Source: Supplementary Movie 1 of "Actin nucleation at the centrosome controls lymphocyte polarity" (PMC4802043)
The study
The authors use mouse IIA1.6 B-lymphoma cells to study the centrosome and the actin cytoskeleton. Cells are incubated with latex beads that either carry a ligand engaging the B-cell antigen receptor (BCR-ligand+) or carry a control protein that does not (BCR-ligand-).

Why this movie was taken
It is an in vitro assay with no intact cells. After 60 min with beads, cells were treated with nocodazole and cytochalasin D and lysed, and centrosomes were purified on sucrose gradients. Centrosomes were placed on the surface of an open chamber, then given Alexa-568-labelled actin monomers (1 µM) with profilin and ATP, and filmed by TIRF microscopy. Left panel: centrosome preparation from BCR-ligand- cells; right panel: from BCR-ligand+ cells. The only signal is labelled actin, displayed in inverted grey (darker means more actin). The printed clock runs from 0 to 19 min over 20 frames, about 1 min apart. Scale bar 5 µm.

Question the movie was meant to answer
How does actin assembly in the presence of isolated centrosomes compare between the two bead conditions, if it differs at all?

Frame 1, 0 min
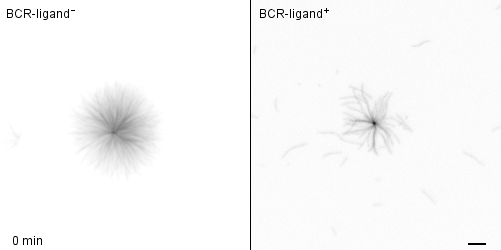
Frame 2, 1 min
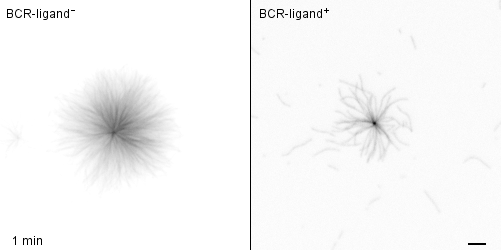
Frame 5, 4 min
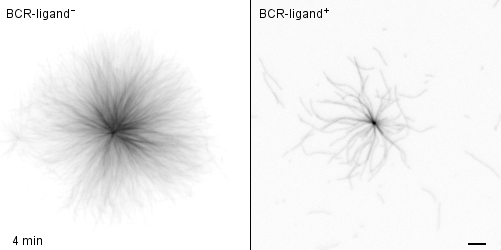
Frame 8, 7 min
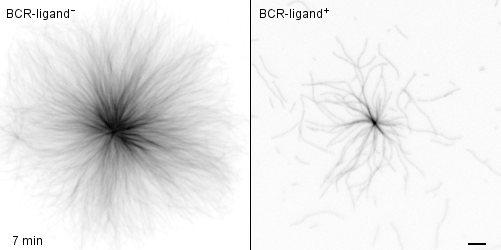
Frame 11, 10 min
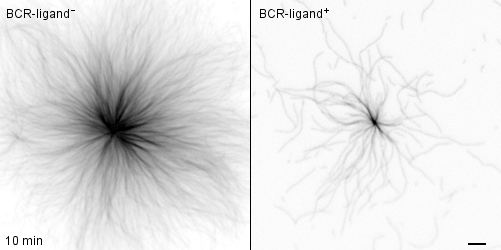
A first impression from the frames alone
The two centrosomes may differ in how long they keep nucleating, not only in how strongly. Seen: both asters exist at clock 0. My earlier measurements put near-core signal up about 2.5-fold in the control from 0 to 7 min, against about half in the BCR-ligand+ aster. The signal 8-10 µm out then about doubles in the control from 4 to 19 min but rises only about 15% in BCR-ligand+. Inference: tracing the tips back (about 14 µm at 3.3 µm/min, about 10 µm at 2 µm/min) puts both starts roughly 4-5 min before clock 0. Constant nucleation from then would give about 2.75-fold growth in the control and 2.4-fold in BCR-ligand+ by 7 min. The control comes close; BCR-ligand+ falls well short, as if most of its filaments formed in an early burst that then faded. Receptor engagement might therefore shorten nucleation as well as weaken it, for example through depletion or inactivation of bound nucleator. The estimate is rough because the start is unseen, display is not calibrated, and filaments can settle into the TIRF layer.

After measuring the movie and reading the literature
Weaker actin growth; a shorter burst isn't shown
Actin around one centrosome from stimulated B cells brightens less than around one control centrosome, but both slow down, and the paper's averages over 14 and 12 asters show a lower curve of similar shape, so there is no good evidence that stimulation makes nucleation stop sooner.

What could not be tested comes first: the film starts minutes after growth began, there is one aster per condition, and no second-colour pulse exists. Nucleation duration is therefore not measured directly.

Seen. In this pair, near-core actin rises 2.3-2.4-fold in control and about 1.6-fold in BCR-ligand+ from 0 to 7 min. The outer BCR-ligand+ gain is 26-37%, not 15%.

The step to 'shorter nucleation' is weak. It rested on the control matching constant nucleation. Once filaments are given time to reach the measured zone, constant nucleation predicts about 3.3-fold in control and 2.75-fold in BCR-ligand+, and both fall short. After 7 min both gain far less than the twofold or more predicted. By 7 min each has made 60-70% of its gain, with wide limits for BCR-ligand+. A simulated strong shut-off (3 min) would have been recovered as 1.7-4.6 min; the near-core BCR-ligand+ value is 8.8 [4.7-100]. So strong early stopping after clock 0 is disfavoured near the core, but milder shortening is not.

Several measurements go the reader's way. With starts fixed by tip extrapolation, BCR-ligand+ saturates sooner, clearly at 4-8 µm. Its late gain at 6-8 µm is lower, and its 8-10 µm ring levels off faster. These lean on an unseen start, on rings the filament front crosses during filming, and on control brightness that does not behave like a filament count. The panels are also unmatched: control background is clipped and its core saturates, and its front moves nearly twice as fast although Methods give one actin mix. Clipping inflates the control rise but cannot explain it alone.

The better evidence is Fig. 3d, 14 and 12 asters. Read by eye, gains are 0.60 and 0.36, and the BCR-ligand+ share does not fall with time (0.49 to 0.60), where fading should lower it. CK666 likewise scales the curve (ratio about 0.4), and Arp2 on centrosomes is about a third. Weaker nucleation on a similar schedule is the simplest account; the Arp2/3 cause is the authors' and remains inference for this pair.

A burst over before filming is not excluded, because Fig. 3d is normalised to its first frame. A colour-switch assay showing where new actin starts exists for mitotic centrosomes (PMC6545563). The difference in rise is already plotted in the source paper, and the added interpretation is not supported.

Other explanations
(1) Receptor engagement shortens nucleation: about 12%. For: smaller fold after clock 0, the pinned-start fits and the 6-10 µm rings. Against: both asters fall short of constant nucleation; near-core fraction of gain by 7 min is alike; Fig. 3d ratio does not fall.
(2) Display artefact alone: about 5%. Clipped floor inflates control fold, but adding back 40 display units still leaves 1.91-1.96 and 60 units 1.79-1.82 against 1.55-1.64. Saturation acts the other way, flattening the control late.
(3) Unequal age or assembly conditions alone: about 13%. For: control front nearly twice as fast though Methods give one mix; free-start fits at 3.5 µm put zero signal at -2.6 min (control) and -5.9 min (BCR-ligand+) with similar time constants, 7.2 and 8.9. Against: tip extrapolation gives only 1-2 min age gap.
(4) Settling into the TIRF layer or branching away from the centre: contributes, unweighed. Control signal times radius rises outward (623 at 2.5 µm, 1770 at 14.5 µm, frame 19) while BCR-ligand+ is nearly flat, so control brightness is not a filament count.

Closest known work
Nearest: PMC4802043 (source, opened): same experiment and same smaller normalised rise; what is left is only the rate-or-duration question, and Fig. 3d leans against shorter duration. PMC6545563 (opened in part): same assay and 2-µm normalised measure on mitotic-arrested against exit centrosomes, with capping protein and a colour switch showing new actin starting at the centre; different comparison, no BCR. PMC6401660 (opened in part): BCR stimulation lowers actin in centrosome fractions, proteasome-dependent; the passages read show no in vitro kinetics. PMC8873515 and PMC8155528: search results only. Farina 2016, the original assay, was not found by search and not read.

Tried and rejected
Ring counts of BCR-ligand+ filaments stay flat at 4-8 µm (9-12, 11-16, 15-19), which would favour early stopping, but filaments bundle and merge at this resolution while ring signal rises by about half, so the count is not reliable; control is too dense to count. A single-speed global model failed in control (speed hit its bound). Time constants from frames 1-9 alone are unconstrained for BCR-ligand+ at 2-6 µm. My first draft said both asters run on the same schedule; the bootstrap in a check shows the movie cannot establish that, so it is withdrawn. view_frames gain blanked the inverted image. Movies s3 and s4 are whole cells. Fig. 3d and 3f values are read by eye from a small image.

